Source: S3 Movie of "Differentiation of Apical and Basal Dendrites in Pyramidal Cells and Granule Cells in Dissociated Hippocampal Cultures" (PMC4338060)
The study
The authors grow dissociated hippocampal neurons from newborn (P0) ICR mice and compare how pyramidal cells and dentate granule cells develop their dendrites, using immunostaining, branch tracing and long-term live imaging. They call the longest dendrite of a neuron its "principal dendrite".

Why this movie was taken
It follows young neurons from day 4 in vitro (DIV 4), with no experimental perturbation. Left panel: a pyramidal cell; right panel: a granule cell (labelled). Cells are transfected with GFP, which fills the whole cell and shows its shape; the display is inverted greyscale, so GFP appears dark on a light background. Cell types were identified after imaging by staining for Math2 (pyramidal) or Prox1 (granule), not shown here. Spinning-disc confocal at 37°C; the printed clock runs from 0.0 to 51.0 hr over 103 frames, about 30 min apart. No scale bar is visible in the first and last frames. The axon is not marked in those frames.

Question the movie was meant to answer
How do the number, length and arrangement of dendrites on each cell behave over time at this early stage, and do the two cell types behave alike?

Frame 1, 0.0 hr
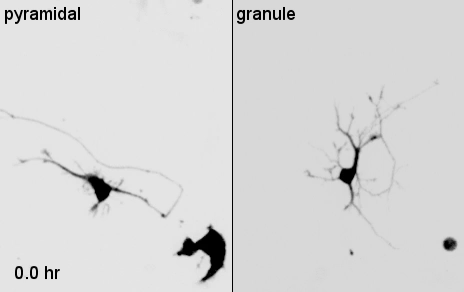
Two young hippocampal neurons, each filled with GFP, are building dendrites after their neuronal polarity appears to be established. In cultured hippocampal neurons, one neurite usually becomes the axon first. The others then mature into dendrites as microtubules extend and stabilise their shafts, while actin-rich growth cones and filopodia explore, branch and retract. In the intact hippocampus, pyramidal cells form distinct apical and basal dendrites, whereas mature granule cells carry dendrites on one side only. Dissociation removes most of the tissue's layered cues, so the movie asks how far each cell type sets its own pattern, and whether early dendrites are kept, lost or reordered.

At DIV 4 the pyramidal cell is nearly bipolar. Two thick, tapering processes leave opposite sides of the soma, one forking near its tip, while short, fine protrusions around the soma are probably filopodia or nascent dendrites. The other continues into a long, thin, even-calibre fibre that bends back past the soma, probably an axon arising from a dendrite-like stem.

The granule cell already has a more branched arbor: one stout stem that divides repeatedly, an opposing process and several thin side neurites. Its principal dendrite is probably on the stout stem, but its axon cannot be assigned from shape alone, since several thin processes are candidates.

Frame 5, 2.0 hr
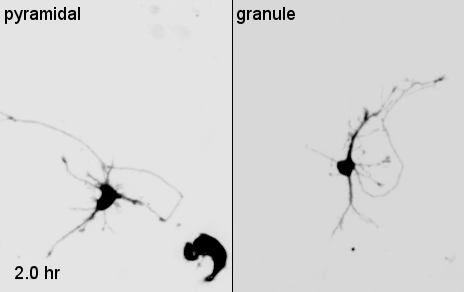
Both neurons are redistributing dendritic growth rather than simply adding length. In the pyramidal cell, the long forked dendrite opposite the axon-like fibre withers over two hours to a thin, club-tipped process. Meanwhile a stubby protrusion from another side of the soma extends within the first half hour, then thickens into the new longest dendrite. Microtubules probably invade and stabilise the winner while the loser's shaft disassembles; competition for shared tubulin or membrane is possible, but untested here. Dendrite identity is therefore still reversible. The axon-like fibre keeps its route while its thicker proximal stem sends out a side branch and withdraws it, which fits a stable axon sharing a plastic dendritic base.

The granule cell briefly extends a long side neurite, then retracts it, and its opposing process shortens and re-forks. Its principal dendrite loses the large fork near its base and thickens farther out, becoming a longer main shaft with short twigs. The thin looping fibre from the soma persists throughout, making it the best axon candidate.

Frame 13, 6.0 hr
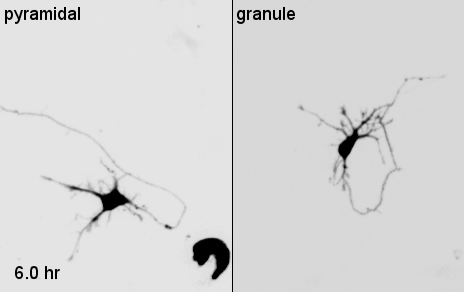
Both neurons are still testing dendrites, with little commitment to any one. The pyramidal cell's new longest dendrite shrinks to a stub by 3.5 hr, leaving a ring of short neurites. Within the next half hour the same side of the soma regrows a thick stub, while another side sends out a long, thin dendrite that largely collapses by 4.5 hr, when a slender branch from the regrown side leads again. By 6.0 hr two dendrites dominate on the side facing away from the axon's exit. My earlier "winner" was therefore only a temporary leader. Such fast reversals suggest that microtubules enter these shafts but are not yet durably stabilised. The axon-like loop keeps its course while its thick proximal stem thins, so axon and dendrite maintenance appear separable.

The granule cell loses its opposing forked process and extends, then withdraws, a long side branch from its principal dendrite. From 4.5 hr its elongated soma advances toward that dendrite and is still advancing at 6.0 hr, probably pulled or pushed by cytoskeletal forces, and the stem shortens. By 6.0 hr most dendrites cluster at the leading pole. The looping fibre bends but persists, supporting its identity as the axon.

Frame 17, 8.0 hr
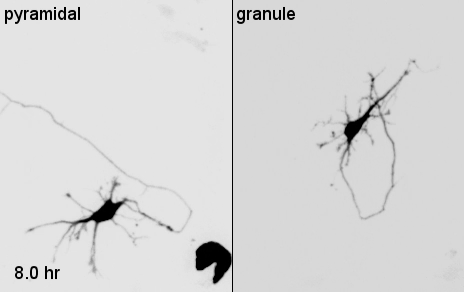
Both neurons concentrate growth on one dendrite, and both somata shift toward it, so arbor and cell body appear mechanically coupled. Of the pyramidal cell's two leading dendrites, one thickens into a stout shaft by 6.5 hr while its rival thins and withdraws. The winner then breaks up into several thinner branches by 7.5 hr, and by 8.0 hr it is a slimmer, redirected dendrite beside a newly grown neighbour. Dominance again lasts only about an hour. The soma elongates along this axis, while a club-tipped neurite near the axon's exit appears to extend alongside the axon's stem. The axon's loop keeps its shape, probably anchored by adhesion.

The granule cell withdraws its long side dendrite, and from 7.0 hr its principal dendrite forks. One arm becomes a thick, straight shaft by 8.0 hr, growing along a thin fibre that is probably the axon's far end, perhaps using it as a track. Unlike the pyramidal cell's leader, this dendrite has kept its direction so far.

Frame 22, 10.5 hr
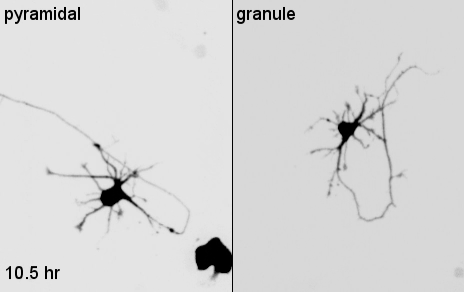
Both neurons dismantle their leading dendrites and shift growth to other parts of the soma. In the pyramidal cell, a short protrusion near the axon's exit thickens into a branched stem by 9.0 hr. One arm becomes the longest dendrite by 10.0 hr, while the former leader on the opposite pole dwindles. A neighbouring dendrite there lengthens until 9.5 hr, then withdraws. The soma shifts toward the new stem and rounds up, probably as pulling forces rebalance. By 10.5 hr another arm reaches the axon with a swollen tip, possibly using it as a track, and the axon's base thickens.

The granule cell's thick shaft shortens sharply by 8.5 hr, so its apparent persistence was also temporary. An opposing dendrite extends until 9.0 hr, then retracts. A process growing beside the distal axon by 9.5 hr, either dendrite tip or axon collateral, later thins. The soma loses its elongation and bears shorter, more radial dendrites, while the axon's loop survives and sprouts a twig.

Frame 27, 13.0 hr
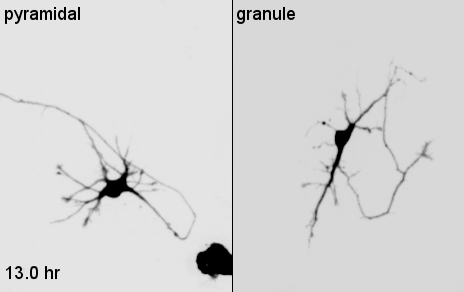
Both neurons again favour a few dendrites, but only the granule cell settles into one clear axis. Its stem opposite the distal axon thickens and by 12.0 hr has extended a long, straight principal dendrite, as many short side neurites withdraw. A second dendrite then grows from the other pole and reaches the distal axon by 12.5 hr, leaving the elongated cell nearly bipolar. The looping axon leaves the principal dendrite's stem rather than the soma itself. It sends out a collateral, tipped by 13.0 hr with a spread growth cone, and kinks toward it, probably under the growth cone's pull.

The pyramidal cell's arm advances along its axon until 11.0 hr, then withdraws, while the former longest dendrite fades. A thick stem near the axon rises by 12.0 hr, thins as it lengthens, and collapses to short twigs by 13.0 hr. A neighbouring dendrite meanwhile reaches the axon, so dendrites may repeatedly use it as a track. Several dendrites now cluster opposite the axon's exit, without a lasting leader.

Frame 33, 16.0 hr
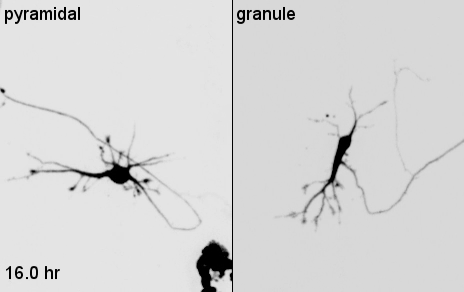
Both neurons now concentrate growth at one pole, and the granule cell also reroutes its axon. Its collateral runs out of view by 13.5 hr and persists, while the older distal arm thins to a faint thread. Microtubules and transported material are probably being directed into the new arm. My earlier view of the axon as stable therefore holds only for its proximal part. The dendrite touching the old arm withdraws by 13.5 hr. The principal dendrite extends as a straight shaft until 14.0 hr, then shortens and divides into a tuft of branches, trading length for complexity, while thinner neurites regrow at the opposite pole.

In the pyramidal cell, one dendrite opposite the axon's exit thickens from 13.5 hr, forks by 15.0 hr and still leads at 16.0 hr, its longest lead in several hours. Neighbours shorten, and the soma elongates toward it. A rival at the other pole peaks around 15.0 hr, then thins. The dendrite following the axon also retracts, and the axon's base slims, becoming less dendrite-like.

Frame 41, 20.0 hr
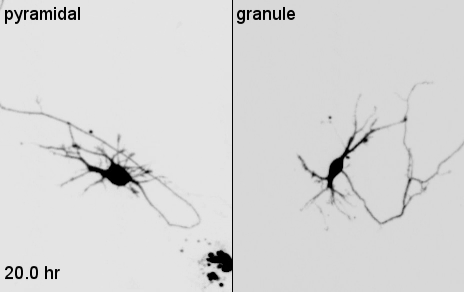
Both neurons overturn their leading dendrites again, and the granule cell reverses its polarity. As its tufted principal dendrite shortens to thin twigs and a curved side branch, the opposite pole grows a thick, straight shaft by 18.0 hr. This shaft thins, re-forks by 19.5 hr, and sends an arm to the older axon arm by 20.0 hr. The soma slides into its former principal stem, so the axon, whose origin barely moves, now leaves almost directly from the cell body. The older axon arm darkens again from 18.5 hr while the newer one thins, so my earlier reading of a lasting reroute was wrong. Cytoplasm and transported material are probably redistributed between arms.

The pyramidal cell's leader lasts beyond 17.5 hr, while a rival crosses the axon and collapses. By 20.0 hr the leader is a short, stout stem with several finer branches, one touching the axon. Dendrites near the axon's base extend, then withdraw, while the axon's loop holds.

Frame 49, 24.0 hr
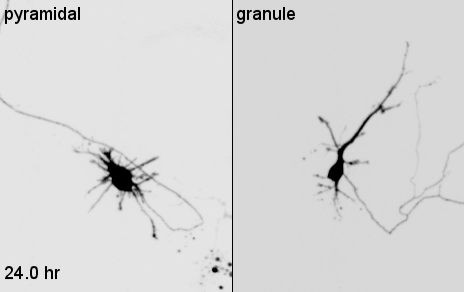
The two neurons now diverge: the granule cell puts its growth into one principal dendrite, while the pyramidal cell loses all its leaders. In the granule cell, the forked arbor reaching the older axon arm becomes a thick, straight shaft between 21.5 and 22.0 hr. It then extends past that arm by 23.5 hr, so axon contact did not stop or hold it. Side branches shorten along the shaft and opposing neurites lengthen briefly, then withdraw, which would fit competition for microtubules or membrane. The older axon arm fades to a thread again while the newer arm persists and branches, so the balance between axon arms is still reversible.

The pyramidal cell carries two stout neighbouring dendrites until 21.5 hr. A third crosses the axon, thickens by 22.0 hr and has gone by 23.5 hr, when the other two have also collapsed. Short, radial neurites remain, and the soma is plumper, perhaps having reabsorbed cytoplasm. By 24.0 hr a club-tipped neurite extends beside the axon's stem, whose loop remains intact.

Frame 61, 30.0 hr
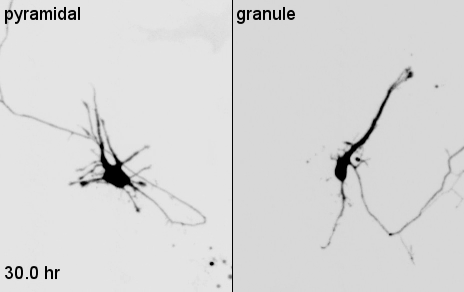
Both neurons now hold a growth axis for hours, but only the granule cell keeps the same leading dendrite. Its principal dendrite thins and shortens by 26.0 hr, then thickens into a stout shaft by 29.0 hr, swapping side branches for a spread, forked tip by 30.0 hr. Its microtubule core probably survives while the tip and twigs remodel. An opposing neurite lengthens from 27.0 hr as the shaft thickens, weakening my earlier case for simple competition. The older axon arm does not simply withdraw: already a thread, it breaks in mid-course by 25.5 hr. By 26.0 hr its far part is a row of specks and only a short stub remains. The neighbouring hook of the axon straightens from 24.5 hr, before the break, so tension may have helped to snap a weakened arm; local degeneration would look similar. A new collateral sprouts at the axon's bend by 28.5 hr. The axon also comes to share a short root with a side neurite by 27.5 hr, so its attachment near the soma is changing too.

The pyramidal cell instead settles on a pole. A club-tipped dendrite crosses the axon by 25.0 hr and a neighbour joins it; they trade dominance at 28.0 and 29.0 hr. By 30.0 hr both are slimmer and side neurites regrow, so this preference remains reversible. The axon's loop persists.

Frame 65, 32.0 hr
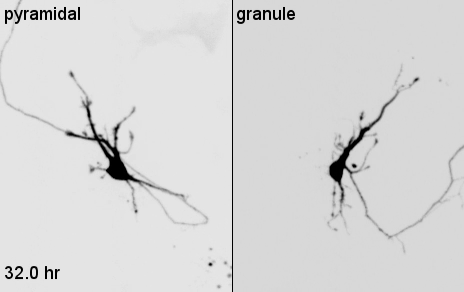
Both neurons keep their main growth axis while remodelling it, and the pyramidal cell strengthens its preferred pole. Its two neighbouring dendrites thicken, and one extends a long, thin, club-tipped process by 31.5 hr. The other redirects where it crosses the axon: a side arm appears there by 31.0 hr and thickens along the axon by 32.0 hr, as its straight arm thins and disappears. Adhesion to the axon probably stabilises the new arm, and microtubules may follow. Most side neurites that regrew by 30.0 hr shrink away, and the soma narrows along this axis. A dendrite at the opposite pole lengthens beside the axon's stem, so the cell becomes more nearly bipolar again.

The granule cell's principal dendrite persists, but its distal shaft slims while new twigs sprout nearer the soma. This probably shifts growth from extension to branching. The opposing neurite shortens and splits into thin branches. The new axon collateral also shortens, so it is not yet stabilised, while the main axon holds.

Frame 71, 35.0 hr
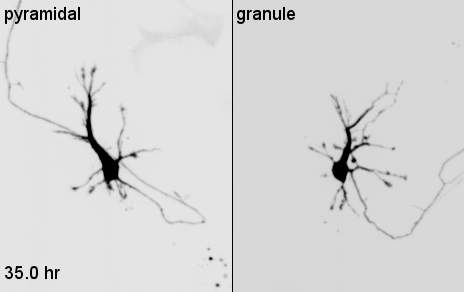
Both neurons now gather growth into a different shaft at the same pole, but only the pyramidal cell consolidates it. One of its two leading dendrites thickens into a single stem by 33.5 hr. The crossing arm of its neighbour loses its arch and collapses against that stem, perhaps by zippering onto it, while the neighbour's base remains as a stub with thin branches. One branch of the stem becomes a stout shaft with a tufted tip, while those along the axon thin by 35.0 hr, so axon contact again gives no lasting advantage. The dendrite beside the axon's stem withdraws by 33.0 hr, and short neurites sprout around that pole, giving a provisional apical-basal-like layout without tissue cues.

The granule cell replaces its leader. A side branch of its stem thickens into the dominant shaft by 33.5 hr, while the old principal dendrite thins to a thread beyond its base. Microtubules and transported material were probably redirected into the new shaft. The growth pole is kept but the shaft is not, which weakens my idea of a durable microtubule core. The new shaft then bends, forks and slims, so by 35.0 hr it is a short stem with thin arms among lengthening radial neurites. The axon's collateral at its bend is lost by 33.0 hr, and its proximal part turns wavy, probably as tension relaxes.

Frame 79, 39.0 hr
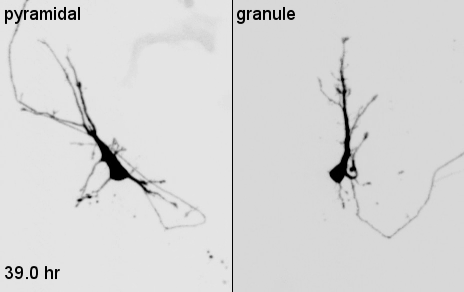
The two neurons swap strategies again: the granule cell re-forms one dominant dendrite, while the pyramidal cell divides its principal dendrite among several branches. In the granule cell, a thin arm of the short stem extends until 37.0 hr, then shortens and forks. The neighbouring arm takes over, becoming a straight shaft with small twigs by 39.0 hr. A side neurite near the axon's origin peaks around 36.5 hr, then withdraws with most radial neurites. The dispersal at 35 hr was therefore temporary; the proximal stem probably keeps a growth bias even though its distal shafts are replaceable.

In the pyramidal cell, the stout shaft shortens by 36.5 hr and ends in long, slim branches. Branches along the axon extend, retract by 37.5 hr, then regrow to its distant bend, so the axon may guide growth without securing it. The dendrite beside the axon's exit thickens, then forks by 39.0 hr, restoring a nearly bipolar form. Both axons persist but straighten in places, probably under tension.

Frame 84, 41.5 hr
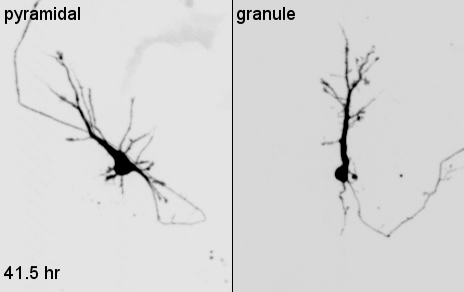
Both neurons now build on an existing principal stem, and the granule cell does so most clearly. Its principal dendrite keeps its direction while the proximal shaft thickens. Side twigs lengthen into branches by 40.0 hr, and a distal fork is established by 41.0 hr, so growth shifts from extension to branching without losing the trunk. Microtubules probably now fill the trunk and enter selected twigs, while tips remain exploratory. The curled neurite near the axon's origin shrinks to a knob by 41.0 hr, leaving a strongly one-sided arbor apart from a thin opposing neurite. The axon keeps its route and sprouts fine twigs distally.

The pyramidal cell withdraws its branch along the axon by 40.0 hr, again showing that contact does not secure it. Of two parallel branches, one thickens and forks by 41.0 hr, and its partner has shortened by 41.5 hr. Older neurites beside the soma retract as others sprout, one lengthening markedly, while the dendrite at the axon's exit breaks into short branches. Its main axis persists, but its secondary dendrites still turn over.

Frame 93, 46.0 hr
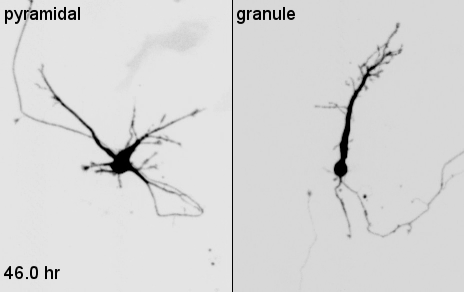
Both neurons now lengthen one principal dendrite by promoting a single distal branch, but the pyramidal cell also builds a second stem. Its leader's branch nearer the axon extends by 44.0 hr to touch the axon well beyond its bend and thickens, while the former main arm withers and the parallel branches are lost. It has left the axon by 46.0 hr. A side dendrite thickens by 44.5 hr, then thins; beside it the soma widens into a new branched stem, probably as microtubules and cytoplasm enter. A dendrite follows the axon past its loop by 45.0 hr, then shortens.

The granule cell loses the straight arm of its fork by about 44.0 hr, and the other becomes a curved continuation of the trunk, tufted by 46.0 hr. The trunk's long persistence suggests stabilised microtubules. The knob near the axon's origin appears detached by 43.0 hr, probably shed. The axon and the opposing neurite, which left the soma side by side, converge by 45.5 hr on one short stalk, so the axon again shares a dendrite-like root. An axon collateral grows back, then shortens. A thin process advances from outside the view from 43.0 hr, possibly another axon or this cell's own returning branch.

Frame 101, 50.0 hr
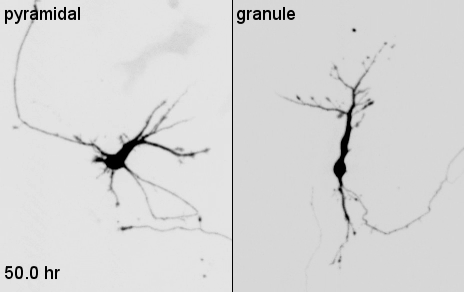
The pyramidal cell hands leadership to its second stem, while the granule cell keeps its trunk but prunes the far end. The pyramidal leader slims by 47.5 hr, is a thread by 48.5 hr and is nearly gone by 50.0 hr, as the second stem thickens and the soma elongates into it. That stem then divides, and one side branch thickens into the new longest dendrite. Cytoplasm and microtubules probably shift between stems. Twigs at the axon's exit withdraw and the shared base slims, leaving a cleaner axonal origin. A process tipped with a growth cone enters from outside, probably another neuron's axon. It touches the bend of the axon's loop at 47.5 hr, then passes on below it.

The granule trunk's distal tuft withers, leaving isolated specks that are probably shed tips. A side branch lengthens by 49.5 hr while a slimmer fork remains distally, so any microtubule stabilisation probably covers only the proximal trunk. The opposing neurite lengthens, thickens and forks, making the cell more bipolar. As their shared stalk grows stouter, the axon comes to branch from this dendrite rather than from the soma, while farther out it keeps its route.

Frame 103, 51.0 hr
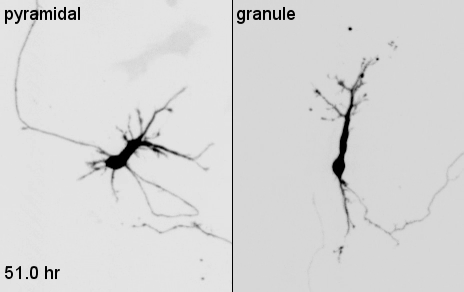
Both neurons end the recording still remodelling, each around one dominant stem. The pyramidal cell's second stem stays thick, but its longest side branch thickens until 50.5 hr, then slims and ends in two thin arms. The stem's bundle of parallel branches resolves into one forked dendrite as short neurites sprout around it, so the stem outlasts its branches. The neighbour's process loses its swollen growth cone and draws back, probably stalled.

The granule trunk also holds, now about 12 hours after becoming a straight shaft, while its long side branch shortens sharply within half an hour and its distal branches retract to a tuft, leaving specks. The opposing neurite, which still carries the axon on its base, thins by 51.0 hr, so the bipolar trend is already weakening. The axon sprouts a short collateral at its bend by 50.5 hr.

At this stage, then, both cells repeatedly replace dendrites while keeping an axon. The granule cell looks more settled: its trunk has lasted, and the same pole has led almost continuously since about 18 hr, though through successive shafts. One cell of each type cannot establish a type difference.

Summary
These hippocampal neurons keep an axon-like fibre while repeatedly replacing their dendrites. Shafts probably last only while microtubules hold them, as actin-driven tips explore and retract; neither was labelled.

The pyramidal cell began nearly bipolar, lost its long forked dendrite by 2 hr and grew short-lived leaders from several sides. It was multipolar at 10.5 hr and bore mainly short, radial neurites at 24 hr. From about 25 hr it favoured one pole, forming a thick stem by 33.5 hr whose branches were dominant at 39 hr. That arbor was nearly gone by 50 hr, after a second stem took over.

The granule cell began with a branched stem, became more radial by 10.5 hr and switched its growth pole by 18 hr. It then kept that pole to 51 hr but changed shafts: a long principal dendrite by 24 hr gave way to a side branch at 33.5 hr, growth dispersed by 35 hr, and a straight trunk formed by 39 hr and lasted while its branches turned over. Both somata shifted or elongated toward leading stems. Both axons kept a proximal route, though the granule axon lost one arm and gained others.

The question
The movie answers partly. In both cells, dendrites appear, lengthen, branch and withdraw within hours, sometimes within half an hour. Beneath these swings the leading shaft lengthens overall: comparing the first 10 hr with the last 11, it grows about 1.7-fold in the pyramidal cell and 1.9-fold in the granule cell, after allowing roughly for brighter GFP. Number does not rise with it: processes near the soma, axon included, stay near seven in the pyramidal cell and fall from about five to three in the granule cell. The arrangement alternates between radial and one- or two-poled, and the principal dendrite changes identity. Compare 0.0, 10.5, 24.0, 39.0 and 51.0 hr. The cells are alike in this instability. They differ in how long a pole leads: about 33 hr in the granule cell, about 22 hr in the pyramidal cell before it moves its dominant stem elsewhere. In the study's companion recordings from DIV 7 and DIV 13, other pyramidal cells keep one main trunk throughout, and granule cells look steadier than here, so the instability probably belongs to this early stage. One cell per type, no scale bar, and axons assigned by shape mean this cannot establish a cell-type difference or final commitment.

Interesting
1. The axon's attachment to the cell changes, and not in one direction. The pyramidal axon first continues from a thick, dendrite-like stem but ends leaving the soma as a thin fibre. The granule axon leaves a dendritic stem at 13 hr and the soma at 20 hr, shares a root with a side neurite from about 27 to 39 hr, and branches from the opposing dendrite by 50 hr. In other dissociated hippocampal cultures, a neurite can become the axon first and then form the dendrite that carries it (PMC11536041); here the soma's movement and dendrite turnover probably also move the junction. Confidence is fairly high for the shape, low for the initial segment's position; live initial-segment labelling with a microtubule marker could test it.

2. The granule axon's two arms trade prominence from 13.5 to 24 hr, then the older thins, breaks in mid-course at 25.5 hr and leaves specks. Starvation of cargo, tension or local degeneration could each explain this. The break is clear, its cause is not, and focus affects the earlier brightness changes. Imaging kinesin cargo and mitochondria, then severing one arm or blocking SARM1, could separate them.

3. The soma moves or elongates into leading stems, clearly in the granule cell from 4.5 to 8 hr and the pyramidal cell at 51.0 hr. Yet from 16 to 23 hr the granule soma slides into its declining stem, away from the newly growing pole, so it does not always follow growth. Live centrosome, Golgi and EB3 imaging, with acute dynein or myosin II inhibition, could establish order and cause.

